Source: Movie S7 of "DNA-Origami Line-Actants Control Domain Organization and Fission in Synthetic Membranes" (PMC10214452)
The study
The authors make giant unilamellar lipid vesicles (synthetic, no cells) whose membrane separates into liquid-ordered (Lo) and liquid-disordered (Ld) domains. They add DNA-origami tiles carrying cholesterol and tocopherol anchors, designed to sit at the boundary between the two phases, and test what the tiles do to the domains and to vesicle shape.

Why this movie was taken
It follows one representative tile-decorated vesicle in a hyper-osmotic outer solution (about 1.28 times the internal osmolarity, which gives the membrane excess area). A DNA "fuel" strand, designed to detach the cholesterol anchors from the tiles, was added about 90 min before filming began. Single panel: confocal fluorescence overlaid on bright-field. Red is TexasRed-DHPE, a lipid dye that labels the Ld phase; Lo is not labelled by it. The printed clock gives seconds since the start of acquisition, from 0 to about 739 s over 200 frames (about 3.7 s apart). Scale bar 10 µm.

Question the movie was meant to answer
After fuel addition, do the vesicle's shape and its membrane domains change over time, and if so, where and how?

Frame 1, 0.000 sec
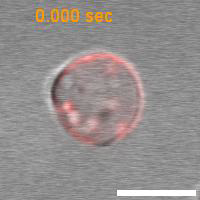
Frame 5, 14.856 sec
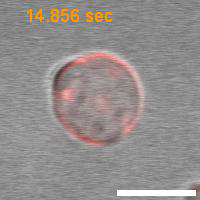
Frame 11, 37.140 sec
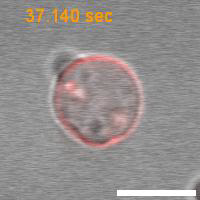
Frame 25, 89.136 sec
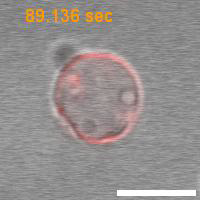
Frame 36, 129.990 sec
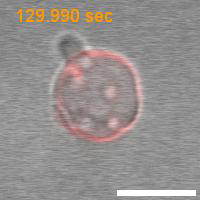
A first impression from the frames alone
An Ld-rich body sits beside the Lo arc before the bud appears, then stays at the bud's base through every reversal. Seen: at 0-18 s a compact body rich in TexasRed-DHPE lies near the lower end of the dye-poor arc and moves with it. After about 30 s it stays at or near the bud's base as the bud goes up, down and up again along the left side, while other internal bodies wander independently. Inference: it may be attached to the Lo/Ld boundary. As the boundary shrinks to a neck, anything attached to it would be carried to the neck, so the body could be a resident of the neck, a place where budding starts, or a plug affecting whether the neck can be cut. The background does not mention such a structure. The tiles are unseen, so a tile-rich membrane fold is possible but untested.

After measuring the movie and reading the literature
Bright membrane lump stays tied to budding domain
In one synthetic vesicle, a small lump of dye-rich material just inside the membrane follows a budding membrane domain almost step for step for 12 minutes, even after the moment the paper shows as separation, which suggests the two are still mechanically linked.

Not testable here: whether the lump is continuous with the membrane, contains tiles, or affects budding. What follows is co-motion in one vesicle, plus one similar static case.

A phase-separated lipid vesicle sends out a dark, dye-poor bud that wanders along its left side. The question was whether a bright, dye-rich lump just inside the vesicle is really tied to that bud.

It is. The bud was tracked from bright-field outside the rim and the lump from red signal inside it. Over 192 frames and about 120 degrees of travel their angles correlate at 0.985 and their frame-to-frame steps at 0.79, with no lag. Shifting one track in time never gives more than 0.15, and error in the vesicle centre never more than 0.18. The gap stays bounded while each wanders widely. In five time windows the lump gives 0.74-0.85; none of 60 forced tracks of other red peaks, many of them duplicates, exceeds 0.38. Looser linked tracks reached 0.47, and higher only for companions of the lump. The rim pattern does not turn with the bud. The lump is present before the bud is visible, so it is not an optical effect of the bud.

Two details of the first report need correcting. At first the lump lies 15-18 degrees beyond the lower end of the dye-poor arc and follows that end, not the whole arc. Until about frame 44 it sits 10-16 degrees to one side of the bud; only later does it lie beneath it.

The likeliest reading, inferred, is surplus membrane folded or tubulated on deflation and attached at the domain boundary. In Movie S6 a bright tail on the edge of one shrinking domain is brightest at 0-30 degrees in 80 of 102 frames, and a bright spot remains where the domain disappears, just above the bud. Against this, S6 has bright tangles elsewhere, and buds in Figure S17 do not all show a red spot. A stuck aggregate or small vesicle remains possible.

Figure 6d frames 657 s as the separated state, yet from 657 to 739 s lump and bud still step together at 0.84. That shows a mechanical link: an uncut neck, a thin tether, or adhesion after cutting.

The paper shows the lump in Figure 6d without comment; the passages read do not discuss it. The nearest opened paper, PMC8252472, reports that tubulation can hinder division of such vesicles. A lump measured co-moving with a domain bud was not found.

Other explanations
1. Free internal vesicle near the bud by chance: rejected; step r 0.79 against null maxima 0.15-0.18, other bodies uncoupled. <2%.
2. Whole-vesicle rotation, drift or centre error: largely rejected; rim pattern r 0.01-0.17, shared-centre null at most 0.18. About 3%.
3. Optical artefact of the bud: against it, the body is the brightest inner red object before any bud is seen (frames 1-8) and lies to one side in frames 9-44. <3%.
4. The Ld collar of the neck seen at an angle: fits frames 53-61 and 94-103, not a spot 1 um inside and beside the bud early on. About 10%.
5. Lipid/dye aggregate or small Ld vesicle stuck at the neck, not continuous with the membrane: not excluded. About 20%.
6. Tile-rich fold: not testable, tiles unlabelled.
7. Bud already cut but adhering to the body's attachment site: not excluded; co-motion shows a mechanical link, not an open neck.

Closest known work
Nearest opened: PMC8252472 (selected passages): deflation divides phase-separated vesicles at the Lo/Ld boundary; slow immersion avoids lipid tubulation, and trapping can cause tubulation and hinder division. Same: excess membrane interferes with division. Left as new: a single body that co-moves with a bud, measured.
PMC10214452 (source, opened): same vesicle, body visible but unremarked.
PMC6081385 (opened): deflation of electroformed vesicles gives inward nanotubes; differs: charged single-phase membranes, no buds.
PMC10859933 (selected passages): hypertonic stress gives spherical invaginations, some cleaved; differs: no Lo bud with a body at its neck.
PMC10784401 (selected passages): theory of closed necks carrying the domain boundary; differs: no attached inclusion.
PMC11940534 (abstract only): bacteria at Lo/Ld boundaries with lipid accumulation; differs: added particle.
PMC12511405 (abstract only): DNA shells bud vesicles with neck scission; differs: no lipid body.

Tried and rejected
First bud tracker jumped to a lower-left bulge, replaced by a continuity tracker. Gap closing because the bud moves outward: r = -0.13, rejected. Shared-centre error as the cause: rejected. S6 edge segmentation fails after about frame 600, so numbers use frames 57-170 and 266-560; the disappearance is by eye. Dye-poor arc ends in frames 4-12 unreliable because the body contaminates the rim profile. Searches for tethered Lo buds and inclusions at scission gave no match.

